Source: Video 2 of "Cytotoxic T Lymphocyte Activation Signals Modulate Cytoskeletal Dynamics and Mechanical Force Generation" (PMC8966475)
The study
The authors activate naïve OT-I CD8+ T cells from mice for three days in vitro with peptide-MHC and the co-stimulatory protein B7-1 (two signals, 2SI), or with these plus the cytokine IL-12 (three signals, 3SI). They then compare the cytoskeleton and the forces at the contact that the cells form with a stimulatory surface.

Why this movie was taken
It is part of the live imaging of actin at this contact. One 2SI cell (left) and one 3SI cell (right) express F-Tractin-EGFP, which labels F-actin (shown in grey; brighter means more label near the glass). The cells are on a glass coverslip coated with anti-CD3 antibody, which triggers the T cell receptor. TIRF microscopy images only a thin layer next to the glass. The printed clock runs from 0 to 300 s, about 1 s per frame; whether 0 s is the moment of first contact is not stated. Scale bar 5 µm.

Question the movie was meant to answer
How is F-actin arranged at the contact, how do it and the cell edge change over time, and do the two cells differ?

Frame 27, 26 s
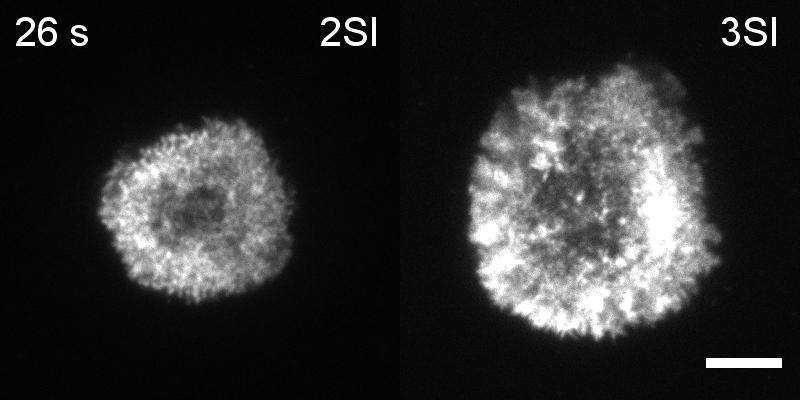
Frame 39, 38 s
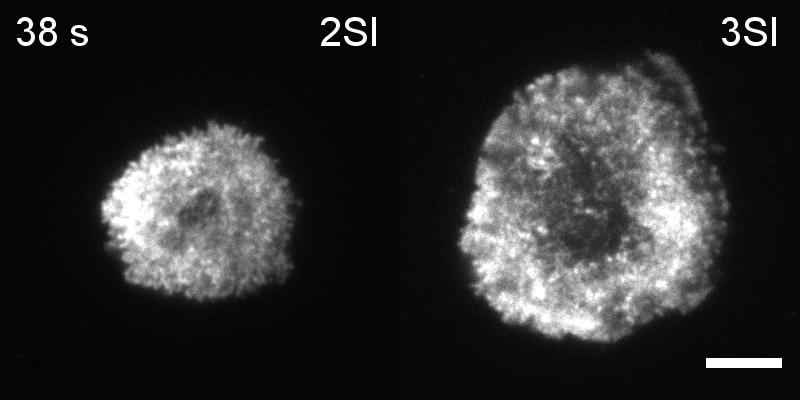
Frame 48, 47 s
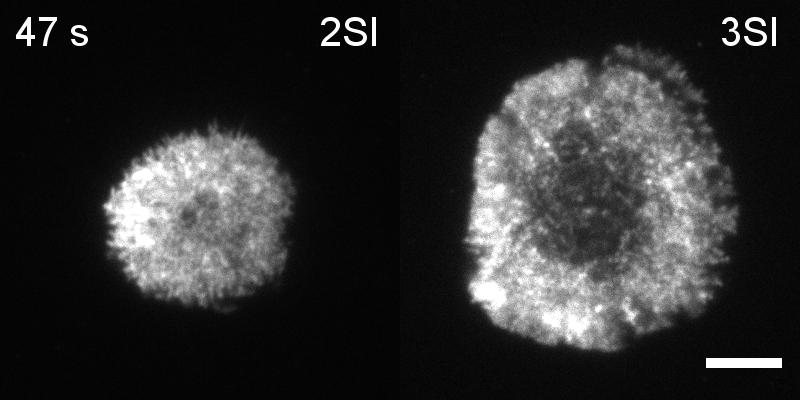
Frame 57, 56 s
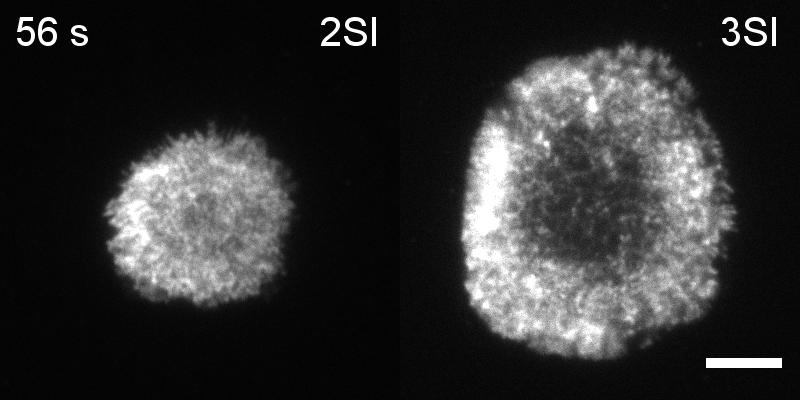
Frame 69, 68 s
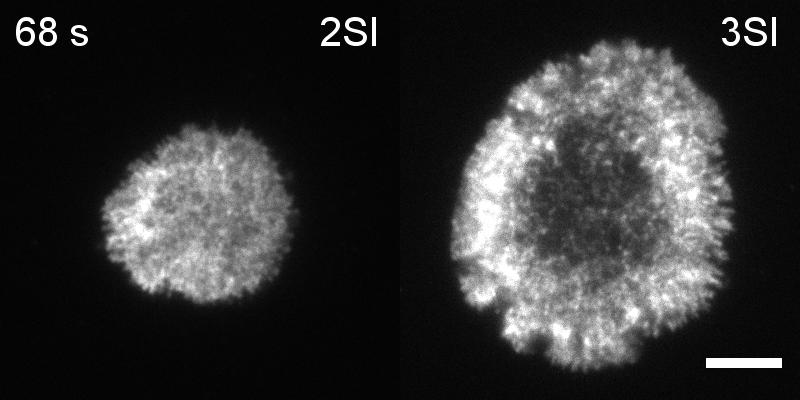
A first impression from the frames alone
The densest actin sector appears to travel round the ring in one direction, like a lateral wave. Seen: the brightest sector sits on the flank opposite the later left-hand band at about 17-34 s, at the lower margin at about 38-43 s, the lower corner at 47 s, the left flank at 51-68 s, the upper part of that flank at 77-85 s, then on the opposite flank again at about 94-102 s. The order is consistently clockwise up to 85 s. From the contact size, this is very roughly half a micrometre per second along the edge, several times faster than the inward flow. Patches grow in place, which fits a wave of successive assembly rather than sliding actin. Known: lateral actin and protrusion waves occur in other spreading cells. Inference: an excitable Rac/Arp2/3 or PI3K signal may circulate round the synapse and pay for spreading sector by sector. The last step skips the top, and only one circuit is visible, so independent local bursts remain possible.

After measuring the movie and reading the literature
Actin bright patch steps partway round T cell
In one spreading killer T cell, once, the brightest part of the outer actin band shifted clockwise over about a third of the rim in roughly 30 seconds; it did not circle the cell, and it may be a few neighbouring patches lighting up in turn.

What could not be shown comes first. The claim needs other F-actin cells, and there are none: one partial pass was seen in one 3SI cell, none in the one 2SI cell. The direction test does not survive correction for the 24 ring-window combinations tried, and no membrane or signalling marker was imaged.

The question was whether the densest F-actin sector travels round the contact. I unwrapped the outer ring into an angle-time map. Both cells carry a fixed brightness bias toward the lower left, which makes the raw brightest sector sit at the bottom or left most of the time. With that bias removed, one diagonal remains in the outer 3 µm of the 3SI cell, from the bottom at about 35-45 s to the upper left at about 62-73 s. Time of maximum rises with angle (r = 0.83-0.95 across thresholds and centres), at about 4-5°/s; line scans gave 1.75-3.5°/s, so the speed is roughly 0.3-0.8 µm/s. Bright episodes end in order along the arc, but their onsets are not cleanly ordered. Clockwise power exceeds counter-clockwise for 0-110 s (0.63, uncorrected p = 0.007). For the whole movie it does not, and indices of -0.48 occur in a myosin and an EB3 cell.

The lap is not there. The right-flank brightness at 17-34 s is a standing burst mostly 2-5 µm inside the edge, with no passage to the bottom. After about 73 s the band stops short of the top, and a separate patch appears at the upper right.

Is the arc a wave? The peak advances in plateaus, jumps and sometimes steps back. A moving patch fits better than one standing burst, but two or three bursts fit as well or better with more parameters. Texture tracking found inward motion of 75 nm/s and no tangential drift, although it could not follow motion above about 260 nm/s. Local assembly, or the cortex approaching the glass, is therefore likelier than sliding; the two are not separated. Edge velocity shows no matching direction and only weak correlation with F-actin, so 'paying for spreading' is unsupported. Rac, Arp2/3 and PI3K are untested.

The source paper's actin text, Figs 1 and 3 and Supplementary Fig 4 do not report this; the image of Supplementary Fig 3 was not opened. The nearest opened paper, PMC12936205, describes radial actin waves in primary CD8 T cells; PMC4289068 shows lateral actin waves in fibroblasts. What is left is a possible lateral case in one cell, of modest interest.

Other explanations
1. Independent local bursts in a chance or loosely coupled order (about 45%). For: plateaus, jumps and reversals, multi-burst fits, standing right-flank burst, later 325° patch. Against: ordered episode ends; uncorrected p = 0.007.
2. Full circulating wave (about 3%). For: the reader's order of bright sectors. Against: gaps at 40-90° and over the top, no direction in the first 40 s.
3. Cell rocking, or the cortex approaching the glass in sequence (about 15%). For: TIRF brightness depends on distance; no membrane marker. Against: nothing decisive.
4. Fixed uneven illumination (under 5% as the cause of the motion). For: both cells carry a lower-left bias (first harmonic 0.17 at 165° in 2SI, 0.10 at 135° in 3SI), which exaggerates the bottom and left sectors. Against: a fixed bias does not move and was subtracted.
5. Sliding or rotating actin (about 5%). Against: no tangential texture drift within the tracker's range.
6. Drift, duplicates or clipping (under 3%). Against: checks.
(Rivals 3-5 overlap with the ordered-shift reading: they would make the shift real but not a wave of assembly.)

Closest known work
PMC12936205 (opened) is the nearest: mouse primary CD8+ T cells on anti-CD3/ICAM-1 bilayers show repetitive actin wavefronts. Same: actin waves at a primary CD8 contact. Differs: outward (radial), in the lamellar zone, actin speed about 41 nm/s, linked to WASP and receptor microclusters; the passages read do not describe motion round the rim. What is left as possibly new is the direction (along the rim) and speed, in 1 cell.
PMC4289068 (opened): circular kymographs show dorsal-ruffle actin waves travelling laterally in disk-shaped fibroblasts, example 0.21 µm/s, many cells. Same: lateral actin waves, similar order of speed. Differs: dorsal ruffles, fibroblasts, repeated.
PMC5762918 (abstract only): fast stimulation-dependent cortical waves in immune cells.
PMC3305346 (abstract only): curvature waves in Dictyostelium, about 35 µm/min.
Lead from memory, not found or opened: Döbereiner et al. 2006, lateral membrane waves in motile cells, which I recall includes T cells; if so, little is new. PMC3542403 and PMC1945041 could not be opened.

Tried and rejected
Full circuit: rejected. Sliding: not found within ±260 nm/s. Edge-velocity wave: none at 0-110 or 15-90 s; 0-150 s 0.28, p = 0.075. Edge-actin lag: at most 0.22. Raw brightest-angle tracking: misled by the fixed lower-left bias. Moving against standing fits: not decisive. Ordered onset: not supported, only ordered ends. Correction for 24 windows: effect not significant. Myosin and EB3 movies: no consistent direction. Could not be run: other F-actin cells, a membrane or Rac/PIP3 marker, surrogates for the other movies.

